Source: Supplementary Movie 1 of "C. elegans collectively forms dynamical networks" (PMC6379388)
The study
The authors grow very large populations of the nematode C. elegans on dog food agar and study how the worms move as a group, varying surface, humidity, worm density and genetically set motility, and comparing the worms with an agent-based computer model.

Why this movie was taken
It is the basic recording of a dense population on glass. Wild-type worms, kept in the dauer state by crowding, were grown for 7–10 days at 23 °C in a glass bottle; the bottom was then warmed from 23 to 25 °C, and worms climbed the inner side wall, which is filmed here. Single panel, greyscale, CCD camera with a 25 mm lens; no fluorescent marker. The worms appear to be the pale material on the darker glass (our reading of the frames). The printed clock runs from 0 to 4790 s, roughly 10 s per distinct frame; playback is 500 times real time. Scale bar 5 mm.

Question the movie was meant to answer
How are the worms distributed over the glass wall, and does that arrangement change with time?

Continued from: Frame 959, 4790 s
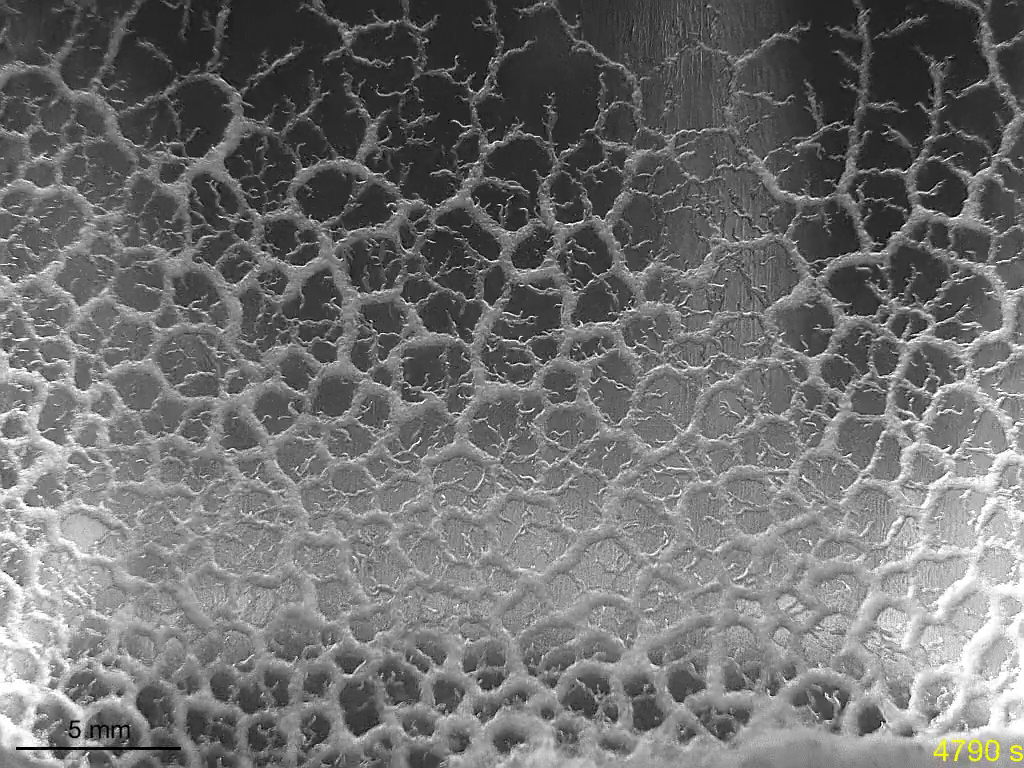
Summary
Dauer larvae crawl on the glass by body bends and gather into multi-worm bundles, which join into a mesh around nearly bare compartments, mostly 1–2.5 mm across. The mesh is already present at 0 s and still there at 4790 s, with thick bundles near the floor and thinner, often open-ended strands above. The worms reshape it steadily: a patch keeps about half its pattern for a minute and almost none after five. Most compartments last one to a few minutes, but some last much longer: one from 3080 to at least 3560 s, losing its lower part on the way, another from 4000 to about 4620 s. Worm-sized threads reach in from the walls, then retreat or build partitions, as when worms cut off the right third of a space almost 4 mm wide at 4550–4580 s. Bundles bend, split and are reused as new walls (1330–1560 s, 3720–3750 s). The whole mesh also creeps toward the floor at about 1.5–2 µm/s. The wall does not fill and turnover does not slow, but the uppermost 2 mm loses about a third of its worm cover, mainly after 2400 s, and compartments there grow larger.

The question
The worms are distributed unevenly, as a connected network of bundles around sparsely occupied compartments, thick near the floor and thin above. The arrangement changes continuously in detail but keeps its general form: a dynamic steady state over most of the wall, with a slow loss at the top. The movie answers both parts clearly at the level of the pattern. The frames at 0, 1960, 3130, 4200 and 4790 s show similar meshes built from different walls, and 3080–3130 s shows a partition directly. It answers only partly how this works: individual worms cannot be followed, exchange with the floor is unseen, and neither adhesion nor motility was altered here. In a companion movie, half a minute of light stimulation frays bundles into branching threads and a different network follows, which supports a balance between clinging and crawling. Because recording starts with the mesh formed, its origin is not shown.

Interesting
1. *The whole mesh sinks while it is rebuilt.* It moves about 0.1 mm per minute toward the floor, at every height measured on the central wall, whereas a network on a horizontal lid in a companion movie shows no net drift. Gravity on wet bundles or a bias in crawling could drive it, and worms must climb some other way to keep the wall supplied. The drift is clear; its cause is not. Turn the bottle on its side, and track labelled worms.

2. *Worm-sized threads fringe bundles and enter compartments, sometimes reversibly (4200–4370 s).* They could be scouts that recruit neighbours, or worms tethered by their tails. Nictation, the dauer's waving behaviour, is less likely on bare glass because it needs a textured surface (PMC10393159), though other worms might provide one. I am confident of the threads, but not of their role. Film sparsely labelled worms at higher magnification, and compare mutants defective in nictation.

3. *The sparse upper edge keeps part of its cap while the region above it thins.* A capping bundle is clear from 3610 to 3840 s; its right half breaks up by 4000 s, but its left half persists and is extended by new bridges by 4200 s. Compartments also shrink from about 1.6–1.7 mm at the top to 1.4 mm by mid-wall, then stay level to the floor, so worm density may set the mesh scale only where worms are few. Moisture or distance from the warmed floor could also matter. Vary density and humidity independently, and change the supply from below.

